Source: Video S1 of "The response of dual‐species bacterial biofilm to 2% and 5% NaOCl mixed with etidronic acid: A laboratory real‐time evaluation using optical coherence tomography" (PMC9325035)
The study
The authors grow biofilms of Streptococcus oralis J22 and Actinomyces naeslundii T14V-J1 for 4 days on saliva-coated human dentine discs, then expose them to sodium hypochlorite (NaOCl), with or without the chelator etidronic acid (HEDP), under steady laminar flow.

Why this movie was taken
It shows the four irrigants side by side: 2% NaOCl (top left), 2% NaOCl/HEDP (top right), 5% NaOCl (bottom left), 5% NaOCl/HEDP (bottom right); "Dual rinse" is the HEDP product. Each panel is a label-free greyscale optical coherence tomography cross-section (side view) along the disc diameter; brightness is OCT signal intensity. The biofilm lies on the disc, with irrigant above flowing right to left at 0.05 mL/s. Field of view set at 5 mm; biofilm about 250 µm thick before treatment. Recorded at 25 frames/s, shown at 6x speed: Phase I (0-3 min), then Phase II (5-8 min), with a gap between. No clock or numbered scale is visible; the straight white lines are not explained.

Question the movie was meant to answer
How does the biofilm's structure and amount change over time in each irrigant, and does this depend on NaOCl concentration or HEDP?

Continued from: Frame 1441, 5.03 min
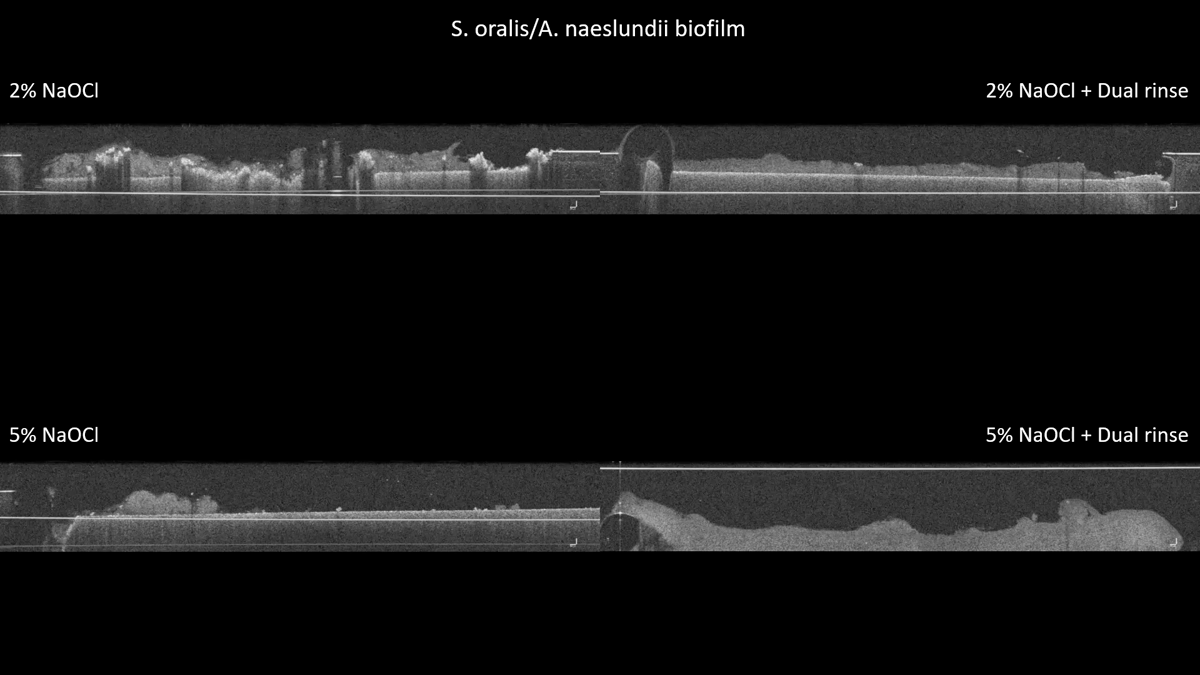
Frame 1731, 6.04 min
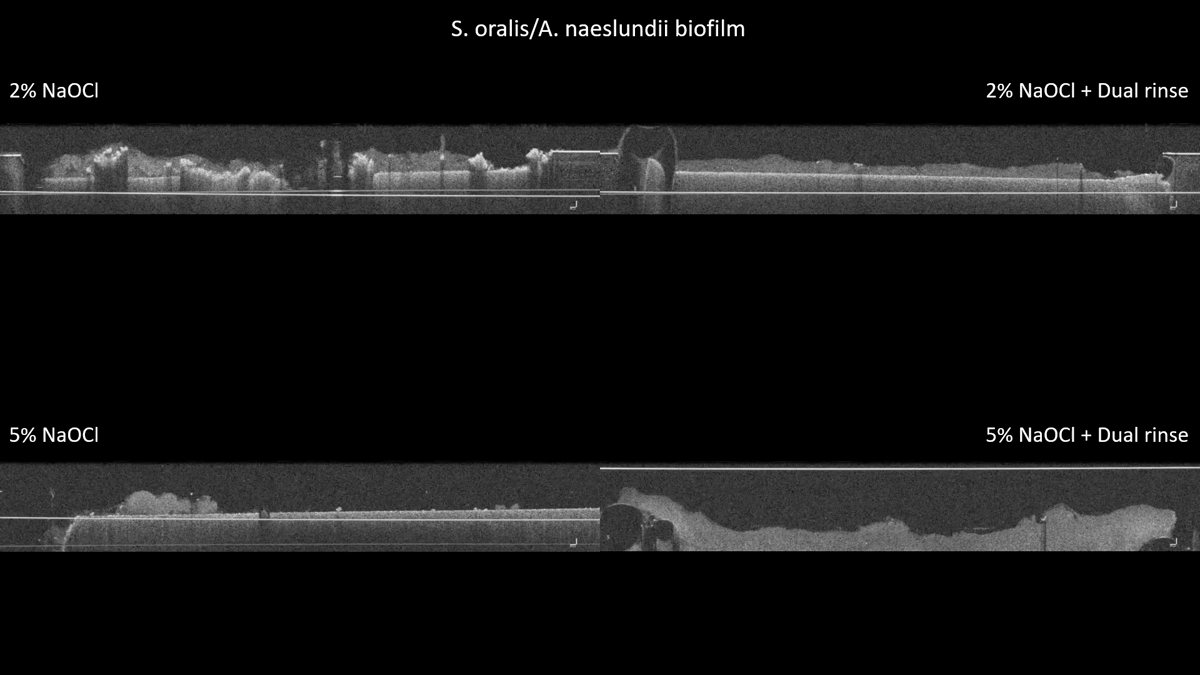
The 5% NaOCl/HEDP biofilm is giving way at its margins while its middle stays continuous, though slowly lower. The undercut upstream knob merges into the shoulder by 5.37 min, so the weakened matrix folds over and deforms rather than tearing off. A dark cavity then opens beneath the upstream edge from about 5.52 min, and the shoulder sinks into an overhang. A second round void also forms beside the first under the downstream lip, which suggests trapped gas separating the biofilm from whatever lies below; the dentine itself is out of view. The narrow dark line near the former knob lies beneath a bright point that moved downstream with the knob, so it is a shadow, probably of a small bubble, rather than a crack.

With 2% NaOCl, the downstream mound's upstream edge vanishes by about 5.14 min and then changes little. Dentine signal disappears there too, so a spreading bubble may hide biofilm rather than remove it. The upstream flap swings upright and narrows, probably fraying under flow.

The 5% NaOCl remnant and the 2% NaOCl/HEDP layer persist, showing that the surviving attachments resist this gentle shear. The latter's bubble changes shape and the nearby flecks leave.

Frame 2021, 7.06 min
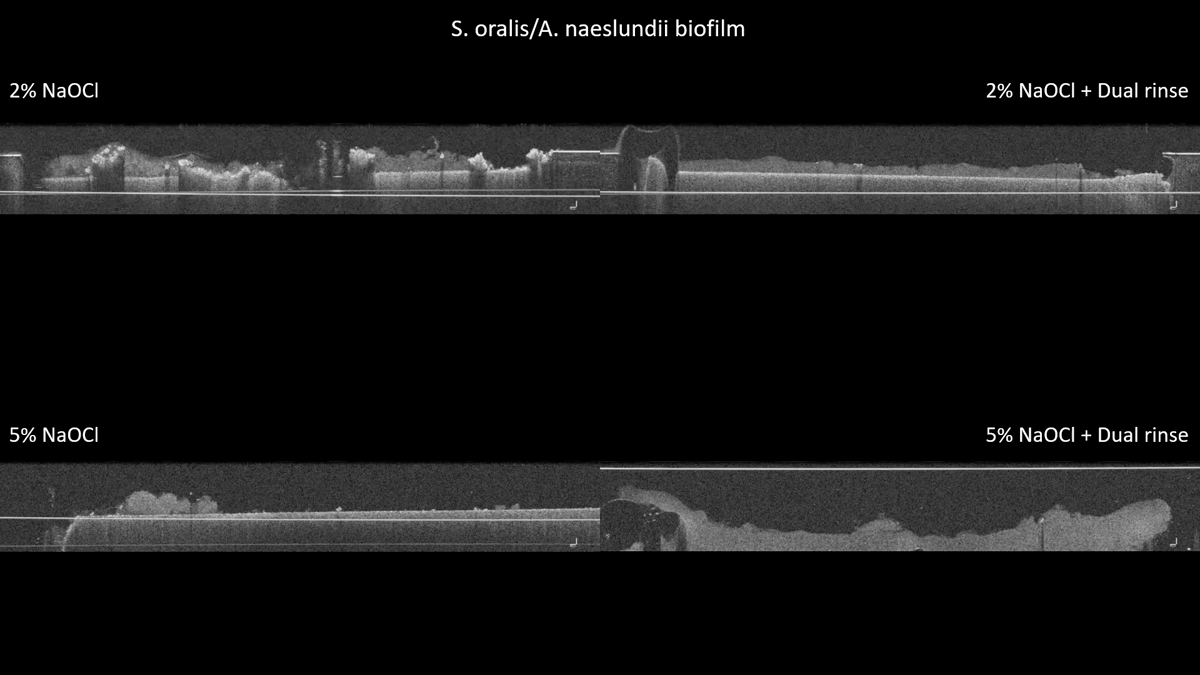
Hypochlorite is still weakening the 2% NaOCl biofilm locally, and its upstream mound responds most. The downstream edge of that mound swells into a bright, rounded body from 6.21 to 6.55 min, then is lower and more compact by 6.72 min. Such quick, partly reversible lifting suggests gas collecting under or within softened matrix and then escaping, rather than steady dissolution. The upright flap thins, bends from about 6.55 min and curls loosely downstream, so its matrix is now too weak to hold it stiff. By 6.89 min a fine film arches over the downstream mound, either a peeling sheet or a bubble wall.

The 5% NaOCl/HEDP biofilm keeps its continuous middle, but its upstream margin rises again from about 6.55 min, turns jagged beside a dark void, then ends as a smooth, rounded lip. The earlier sinking was therefore not progressive collapse; gas filling and emptying could flex this loosened edge.

The 5% NaOCl remnant and the 2% NaOCl/HEDP layer barely change, so their remaining attachments still withstand this flow.

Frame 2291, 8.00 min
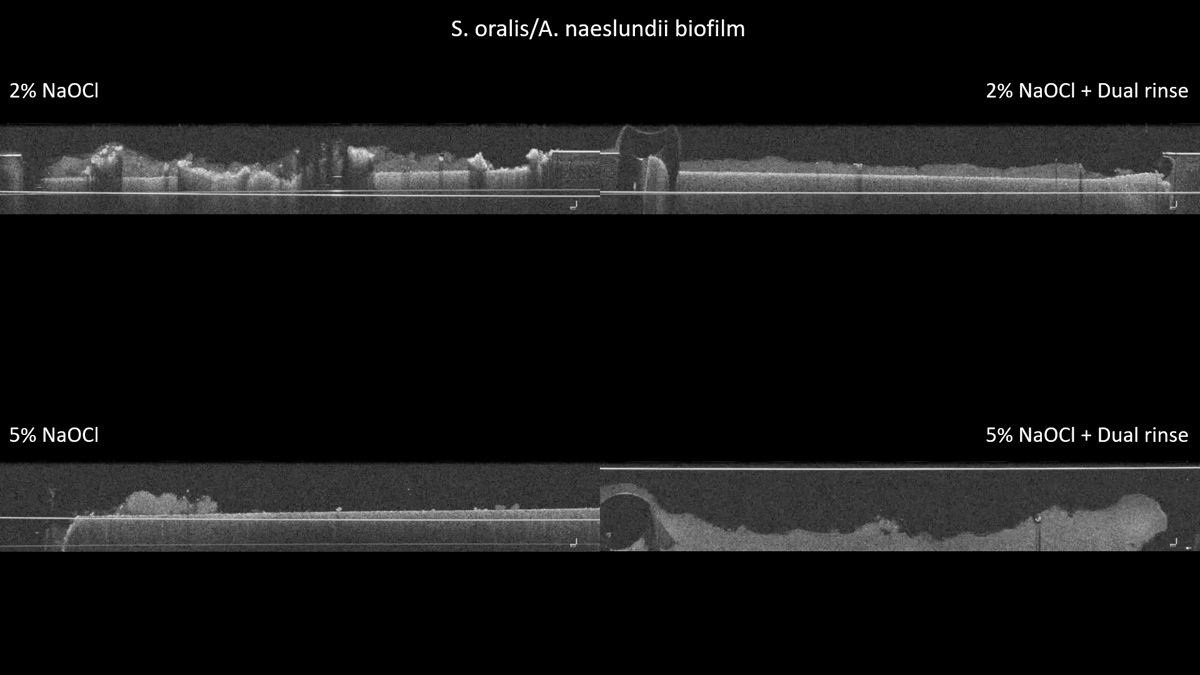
Gas under the downstream edge of the 5% NaOCl/HEDP biofilm appears to coalesce. The partition between two adjoining voids breaks at about 7.2 min, and by 7.36 min there is one smooth, bright-rimmed cavity. The lip rises by about a fifth as this happens, and the biofilm drapes over the cavity as an unbroken arch. The matrix has therefore lost its support there but still coheres well enough to bend and stretch. A small ring-like body still caps the narrow dark line near the upstream end, as a bubble above its shadow would. Between the ends the layer stays continuous, but its visible height is now about half that at the start.

With 2% NaOCl, the downstream mound's hidden upstream edge reappears as a peak by 7.53 min, so its earlier disappearance was at least partly masking. The curled flap on the upstream mound shrinks and is gone by the end, probably torn off or moved out of section.

The 5% NaOCl remnant holds. The 2% NaOCl/HEDP view stops changing altogether at about 7.4 min, down to the speckle, so it is a repeated image and says nothing about that layer afterwards. The 5% NaOCl biofilm lost most of its cover, and both HEDP-treated layers stayed continuous though dimmer, but unequal starting structures and single examples prevent attributing this to chemistry alone.

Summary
*S. oralis* and *A. naeslundii* are held together, and to saliva-coated dentine, by adhesins and matrix. Hypochlorite probably cuts these bonds, letting gentle shear and gas deform the biofilm. Times are movie labels, not exposure: the gap falls at 4.00-4.02 min, a moment apart in different panels, so each 3-minute phase fills about 4 label-minutes.

The clustered 5% NaOCl biofilm fails first: clusters lift (0.37 min), one rises straight up and detaches (0.60 min), and the next creeps downstream as a softened dome (1.21 min) that breaks up and is swept away (1.65-1.75 min). A downstream remnant and small upstream patches remain. The 2% NaOCl biofilm hollows from about 2.8 min; its central mound tears open at 3.9-4.0 min, and its last peak goes as a bubble appears (4.26-4.28 min), partly masked by shadows. With 5% NaOCl/HEDP, the middle sinks while the ends swell and flex from about 2 min; the layer stays continuous, finally arching over a cavity. The 2% NaOCl/HEDP layer loses a hump but keeps its height until its image freezes at about 7.4 min. Surviving biofilm dims in all four.

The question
The movie answers this partly. Structure changes by detachment, softening, hollowing and gas lifting, with surface thinning clearest in 5% NaOCl/HEDP, whose visible mid-layer height falls to about three quarters by 1.8 min and half by 8.00 min. Its base is out of view, so the true fraction lost is unknown. 5% NaOCl visibly loses the most cover; 2% NaOCl loses less and more locally. Both HEDP-treated biofilms remain continuous layers, so HEDP shows no obvious extra detachment here. Continuity is not integrity, however: in the same model, lower OCT brightness marked a disrupted layer that detached easily (PMC7328852).

Concentration may matter, and in related static tests 5% NaOCl disrupted more biofilm than 2% (PMC7328853). But here the 5% NaOCl biofilm began clustered and sparse. One section per irrigant, unequal starts, shadows, trapped gas and the unseen interval prevent firm conclusions about either factor. OCT brightness does not show killing.

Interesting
1. Every biofilm becomes dimmer and more transparent, even where its outline holds (0.00, 1.21, 4.02 min). With 2% NaOCl/HEDP, brightness above the irrigant background roughly halves at nearly constant height, and 5% NaOCl/HEDP dims about as much. Steady irrigant brightness argues against display scaling. Lysis or matrix loss could leave a hydrated, emptied gel, so height would overstate surviving biomass. The dimming is clear; its cause is uncertain. Test with calibrated attenuation, matched confocal staining and viable counts, including a buffer control.

2. Gas probably works as a mechanical agent. The 5% NaOCl cluster rises vertically despite sideways flow, and the 5% NaOCl/HEDP lip drops when its cavity vanishes (3.95 min), then stretches unbroken over a merged cavity (7.2-8.0 min). Cohesion there seems to outlast support from below, though the dentine boundary is not visible. I am fairly confident about gas. Compare degassed irrigant and measure stiffness and adhesion by indentation or shear ramps.

3. The 5% NaOCl remnant keeps its shape and brightness from 4.00 to 8.00 min after its neighbours left. It may have stronger anchors, a different species mix, or shelter beside the holder. The persistence is clear; the explanation is a guess. Test with species-specific FISH, matrix stains, rotated discs and reversed flow.

